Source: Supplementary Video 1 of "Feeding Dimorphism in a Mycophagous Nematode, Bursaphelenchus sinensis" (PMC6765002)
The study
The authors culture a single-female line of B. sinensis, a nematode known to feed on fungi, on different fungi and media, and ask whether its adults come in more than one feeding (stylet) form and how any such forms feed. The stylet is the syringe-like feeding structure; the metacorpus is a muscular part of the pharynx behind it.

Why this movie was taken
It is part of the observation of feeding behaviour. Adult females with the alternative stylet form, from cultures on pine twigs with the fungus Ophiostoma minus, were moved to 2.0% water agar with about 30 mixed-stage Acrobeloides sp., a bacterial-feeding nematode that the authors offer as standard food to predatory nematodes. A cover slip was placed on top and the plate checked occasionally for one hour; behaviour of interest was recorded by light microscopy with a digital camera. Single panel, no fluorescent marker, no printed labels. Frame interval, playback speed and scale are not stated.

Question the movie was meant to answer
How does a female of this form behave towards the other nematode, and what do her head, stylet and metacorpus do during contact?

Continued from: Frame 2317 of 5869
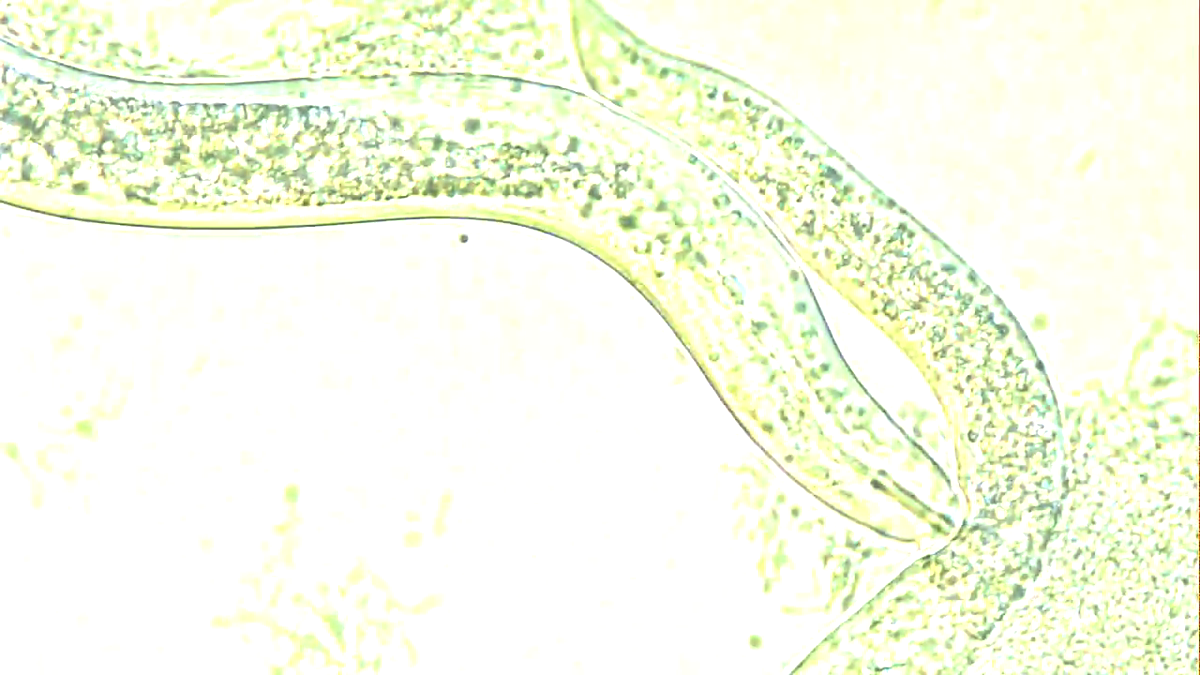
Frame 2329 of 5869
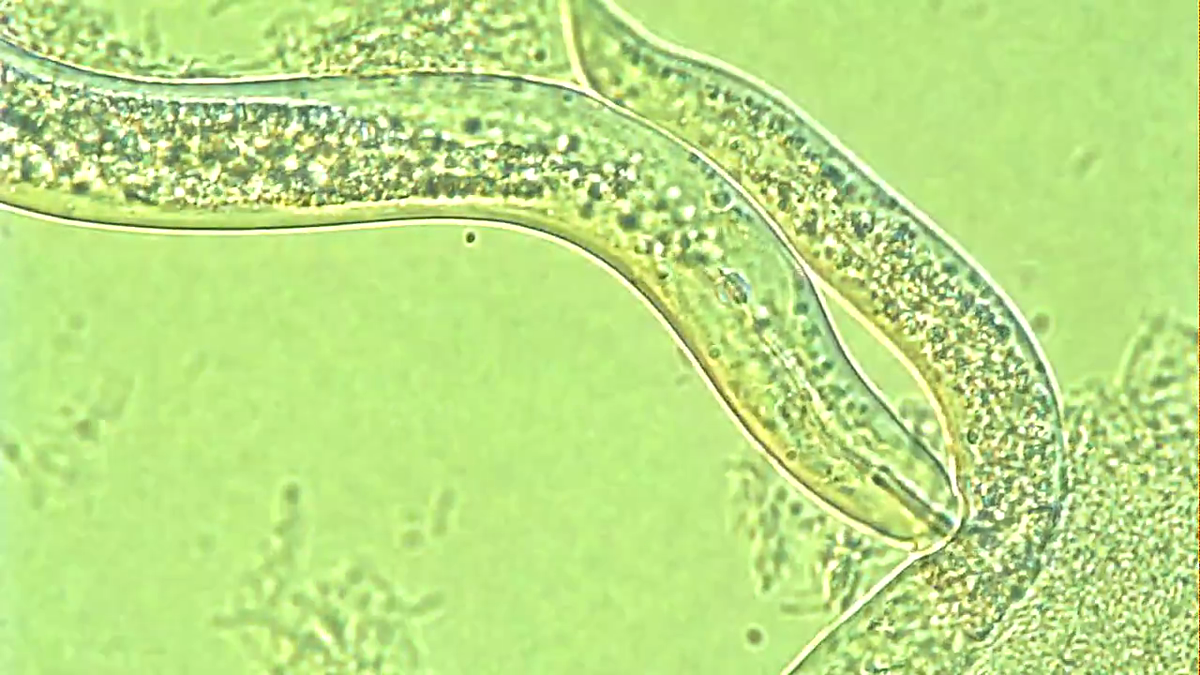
The female's still hold begins to give way. As exposure recovers, her stylet has tilted by a few degrees toward the line of the other worm's body, and its base and the metacorpal valve have shifted slightly while debris fixed to the agar has not moved. Her lips remain on the same stretch of flank, so the bright spell hid no release or new strike and was not a cut. A small contraction of her body-wall muscles on one side would produce this.

The metacorpal valve can be seen again, joined to the stylet by its fine duct, and it looks broader than before, with some inner structure. It may be opening, the first sign of pumping since the hold began, but a single view at changed exposure cannot settle that.

A smudgy grey streak lies just inside the other worm, roughly in line with the stylet, and appears under both exposures. It is therefore not merely a brightness effect, and could be an inserted tip or local disturbance of the contents, but overlying granules remain possible and the cuticle still looks continuous around her lips. The flank stays full, so ingestion remains undemonstrated.

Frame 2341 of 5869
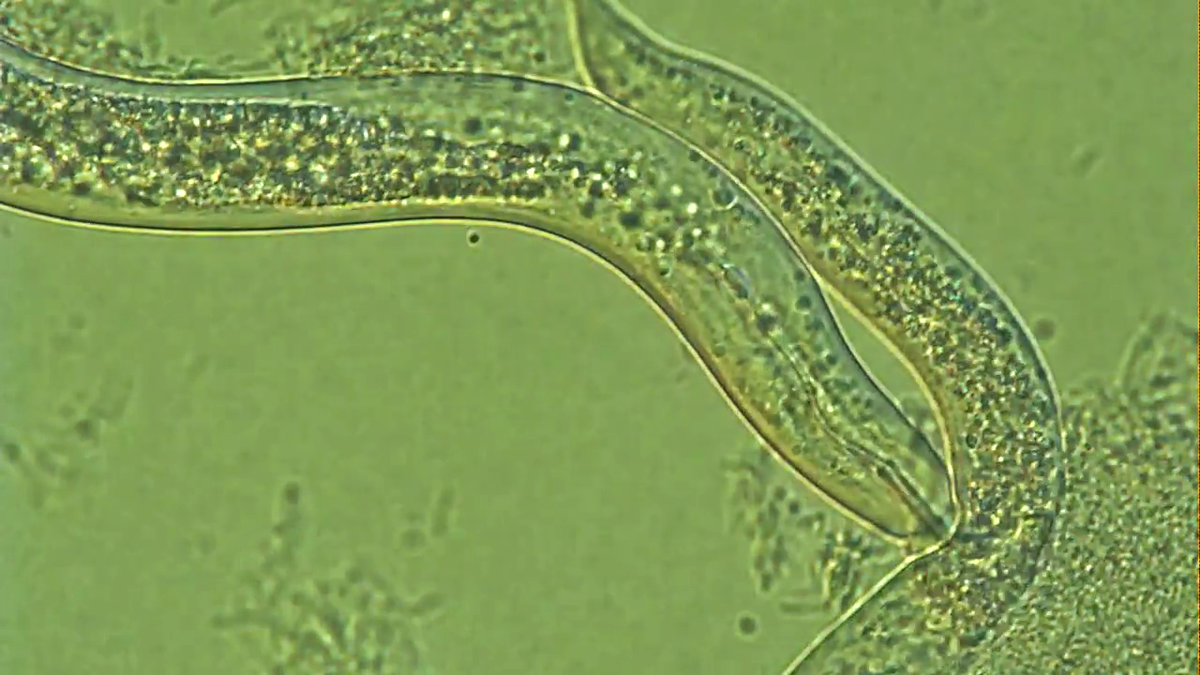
The female starts moving again: she bends her head so that the stylet turns by roughly ten degrees toward the other worm's long axis. The gripped wall is drawn toward her side with the lips, by several per cent of the stylet's length, while debris fixed to the agar stays put. Contact does not open, so this again fits attachment, and her body-wall muscles are the likeliest cause; a loose particle drifts nearby, but floating material says little about animals that move against a fixed background.

Her stylet changes from a solid dark rod to a paler shaft with fine edges, and the duct behind it sharpens, which points to a slight refocus rather than retraction. The metacorpal valve is a slim oval at the end; if it was open just before, it has closed. A short grey streak still lies just inside the other worm, at an angle to the turned stylet, so it is not a clear extension of it, although a tip could be out of focus. The other worm stays full with no visible struggle, so ingestion remains undemonstrated.

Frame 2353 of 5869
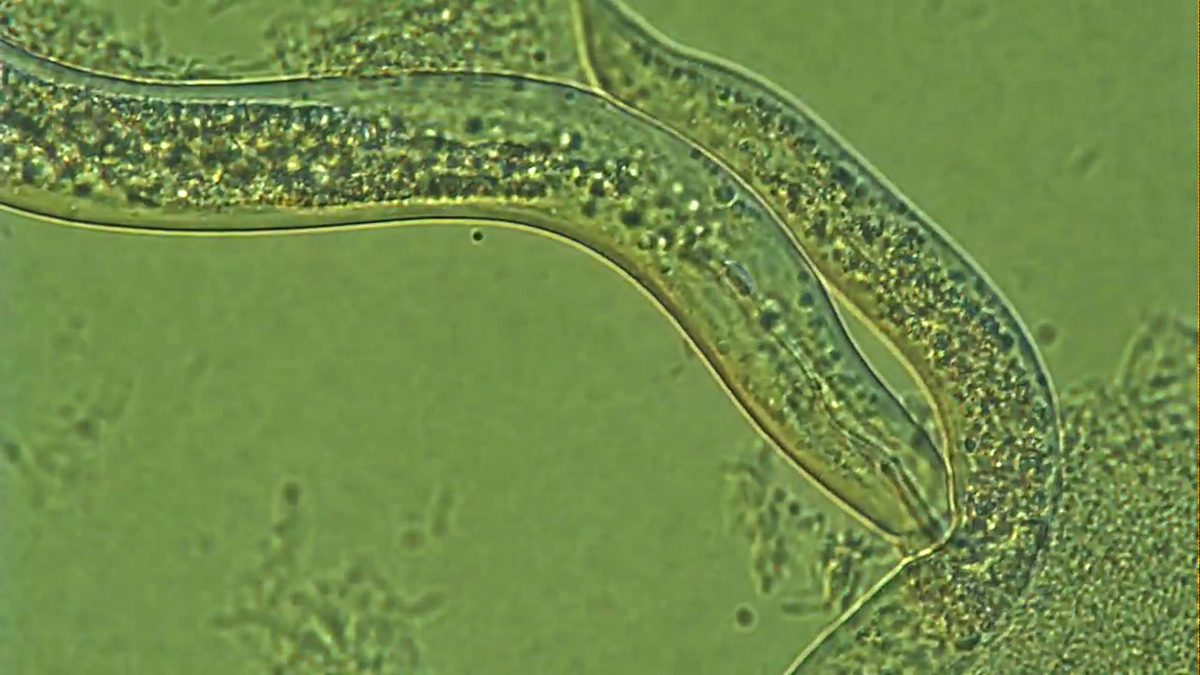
The female carries her head swing to its extreme. Her stylet turns several degrees further toward the other worm's long axis, her neck and the metacorpal valve move with it, and the gripped wall stays against her lips. This is the same levering movement she made before her still hold, and it shows that the hold was a pause within one attack rather than its end.

Just inside the other worm a short dark line shrinks to a smudge against the wall. A tip being drawn back could do this, as could granules shifting as the wall moves or a slight refocus. Her stylet base does not retreat from the lips, which argues against a large withdrawal by the retractor muscles.

The metacorpal valve keeps a closed oval, now crisper, with the duct running forward to the stylet, so no pump stroke is caught here. The other worm remains full and passive, so ingestion is still unproven.

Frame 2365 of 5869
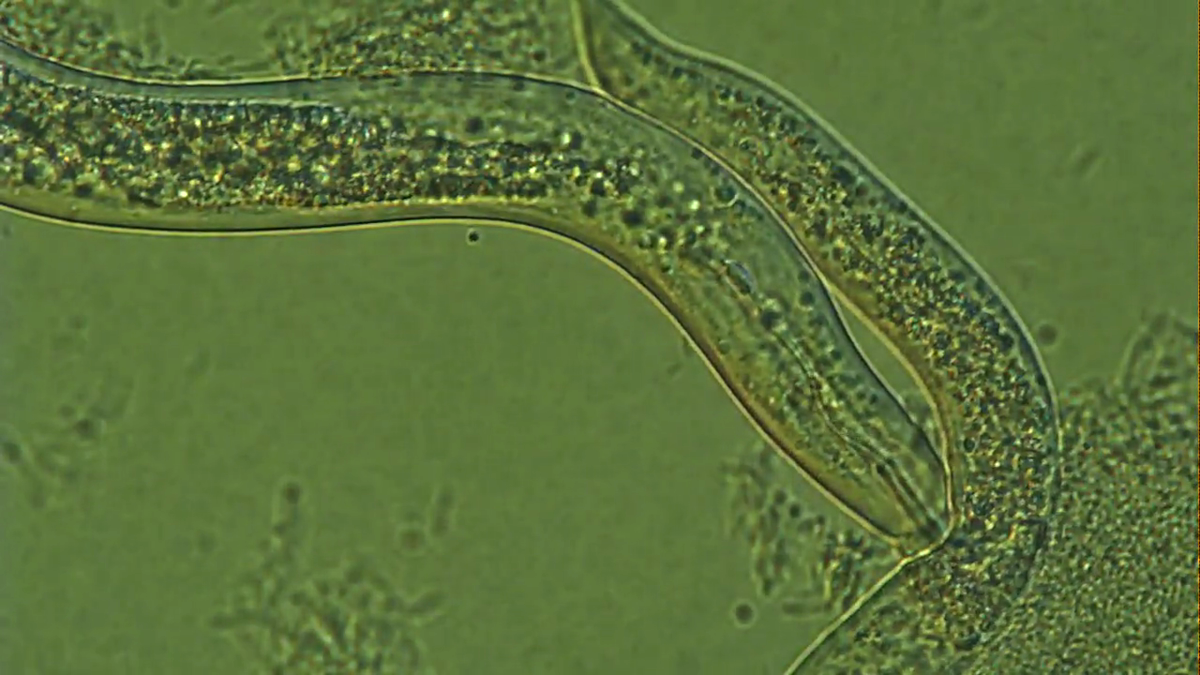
The female pauses at the end of her swing. Her lips press on the same point of the other worm's flank, the neck keeps its new curve, and the stylet base stays the same distance behind her mouth, so neither protractor nor retractor muscles have moved it detectably. The dimming affects animals and empty agar alike and comes from the illumination.

The small dark smudge just inside the contact persists without shrinking further. A tip being steadily withdrawn should have kept changing, so the withdrawal I raised in the last note loses support; a granule lying against the wall, or a stationary tip, fits equally well.

The metacorpal valve keeps its slim oval outline with the duct still in focus, so no pump stroke is caught over this short stretch, though a quick one could be missed. The other worm remains full and passive, leaving secretion, slow ingestion and rest all possible.

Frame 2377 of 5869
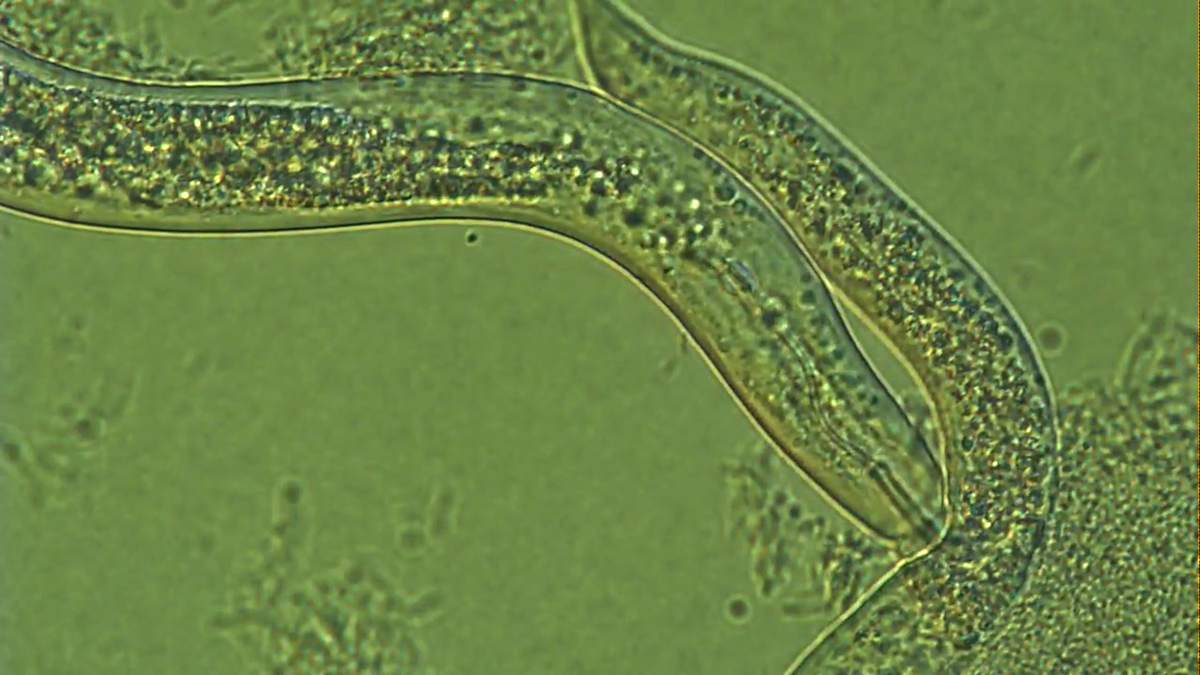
The female begins to swing back, turning her stylet a few degrees toward its earlier direction while her lips stay on the same point of the other worm's flank. Her stylet comes into better focus as a straight shaft with two dark walls and a pale core, which fits a hollow tube ready to carry secretion out or food in. Its base moves with the tilt of the head and stays about as far behind the lips, so retractor action is not shown.

The other worm's cuticle passes around her lips as a continuous bright line, and the dark smudge inside it no longer stands out from the granules. That weakens the stationary-tip reading in my last note, though a fine puncture could lie out of focus.

The metacorpal valve keeps its slim oval outline while the duct ahead sharpens, so no pump stroke is caught here. The other worm stays full and passive, and ingestion remains undemonstrated.

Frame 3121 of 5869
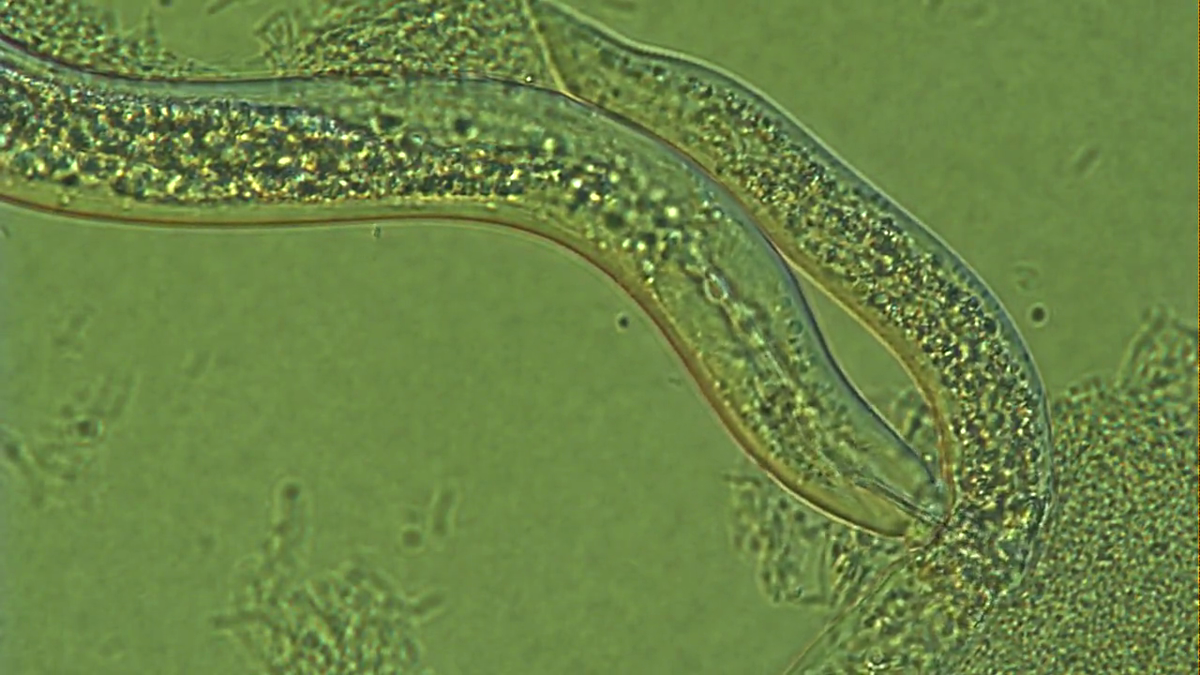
The female is fully back to rocking her head about the gripped point, and her metacorpus pumps again. Her stylet swings through tens of degrees, from nearly along the other worm's body to pointing straight across it, pauses there for two spells, and ends part-way back. Her lips stay on that stretch of flank while the neck bends behind them, so the lips act as a pivot. Midway she also draws her trunk back by about a quarter of a stylet length without letting go, which tugs on the attachment.

The metacorpal valve opens round with inner structure at least seven times, and is slim again within about twenty frames each time. Several openings come in stretches with no refocus, and the cells beside the valve do not change with them, so these are pump strokes. They are more widely spaced than in the first bout. Resumed rocking and resumed pumping belong together, as they stopped together, which makes a feeding attempt more likely than simple grappling.

The stylet base stays about as far behind the lips, so no independent thrust is shown. A dark streak lies just inside the wall, roughly in line with the stylet, but granules make similar marks. The other worm is carried slightly but remains full, without obvious struggle.

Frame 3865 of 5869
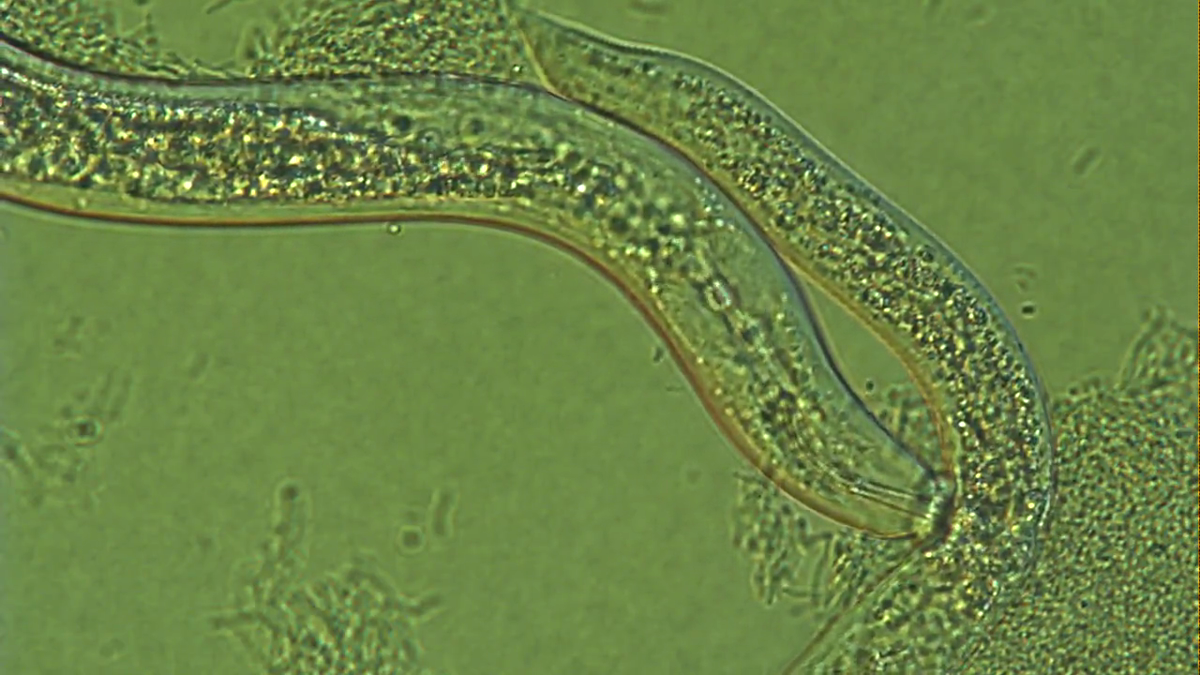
The female keeps working her head about the same grip, pumping as she does so, and one bend gives the best evidence so far that her stylet tip is inside the other worm. She alternates between holding the stylet nearly in line with her neck and tilting it across, then kinks sharply so that it points almost straight through the prey's flank. There its fine paired edges run on past the wall into the granules, while the base stays about as far behind her lips as before. This favours a tip already lodged and being levered by body-wall muscles over a fresh thrust by protractors, though a shaft lying over or under the prey is not excluded. She then partly relaxes, and the extension is lost from view.

The metacorpal valve opens from a narrow slit into a round body with a dark centre at least nine times, each opening lasting less than about twenty frames. Its surroundings stay in the same focus, so dilator muscles are driving repeated pump strokes, irregularly spaced but more frequent early in the interval. With the mouth fixed on the prey, fluid is probably being drawn in, but the prey remains full and does not visibly struggle, so removal of its contents is still undemonstrated.

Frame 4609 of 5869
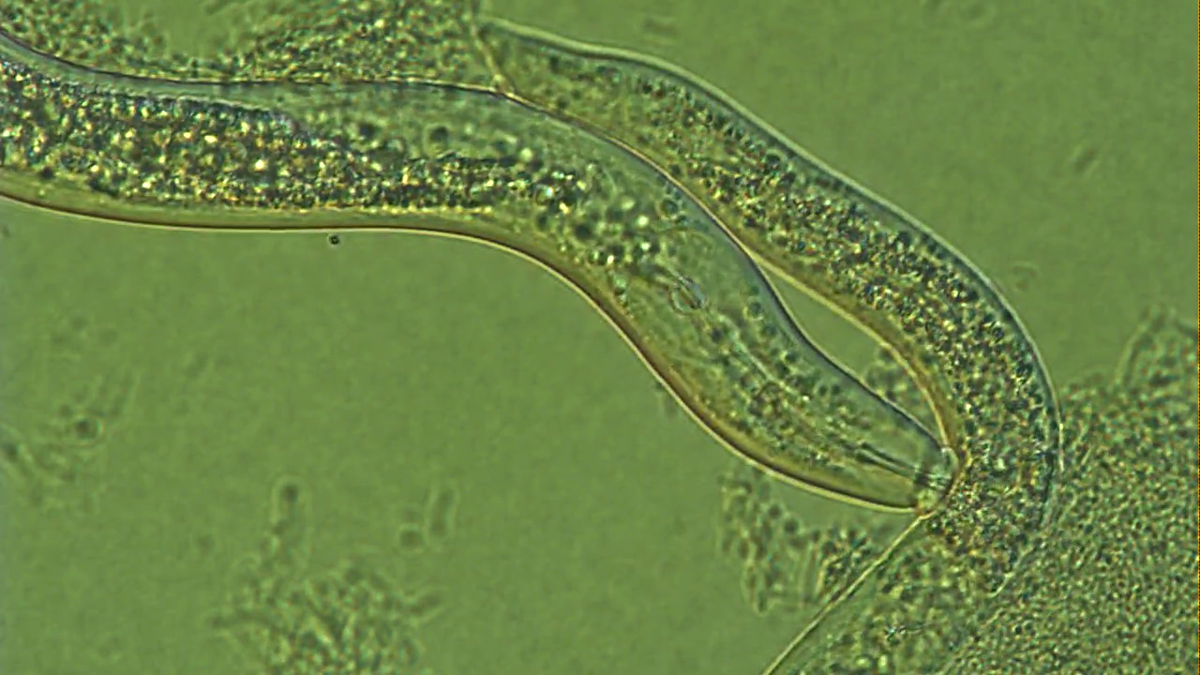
The female repeats the same levering attack without releasing her grip. She bends her neck until the stylet points across the other worm, swings back so that head and neck lie almost straight and the gap between the bodies narrows, then kinks across again, tilting the stylet beyond a right angle to her neck line, and finally relaxes part-way. In that deepest kink the gripped flank and the granules beside her neck are carried along by more than half a stylet length, so her body-wall muscles are moving the other worm as well as her own head. The stylet base stays about as far behind her lips, so the protractors show no separate thrust. At the steepest tilts fine edges again seem to run a short way past the wall, in line with the shaft. That fits a lodged tip, but granules give similar streaks, so insertion is likely rather than shown.

Her metacorpal valve pumps only sparsely here: it is clearly caught open twice, once during each main kink, and is otherwise slim. Vigorous levering without frequent pumping suggests that the two can be uncoupled, perhaps because she is working the stylet rather than drinking. The prey stays granular and full, without obvious struggle, so loss of its contents is undemonstrated.

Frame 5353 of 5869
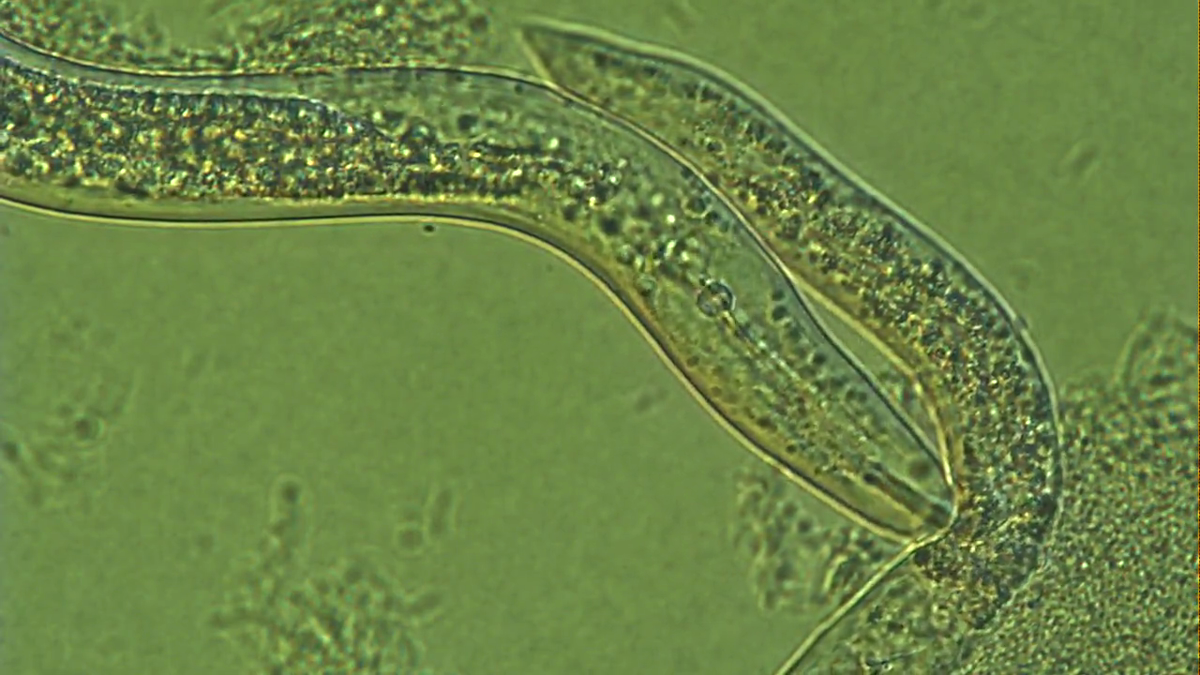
The female keeps levering her head about the same grip, pumps her metacorpus frequently, then pushes forward in line. She kinks twice until the stylet points across the other worm, largely straightening after the first kink and, after a pause, bending past her neck line following the second. In each kink the stylet stays a rigid, double-walled rod while the flexible duct bends sharply behind its base, so her body-wall muscles turn the whole head. The base stays about as far behind the lips, and the shaft cannot be followed clearly past the wall, so neither thrust nor insertion is shown.

The metacorpal valve opens round at least eight times, during kinks, straightening and the final push alike, and is slim again within about twenty frames in nearly every case. Because the openings occur in every posture and the cells beside the valve change far less, focus or rotation cannot account for them. She is pumping while attached, so a feeding attempt is likely, although nothing can be seen passing along the duct.

At the end the gap between the bodies narrows, and her lips, her metacorpal valve and the other worm's tapered end all shift forward while distant debris stays put. She may be pushing her prey along, though its own movement could contribute. The prey remains full, without obvious struggle.

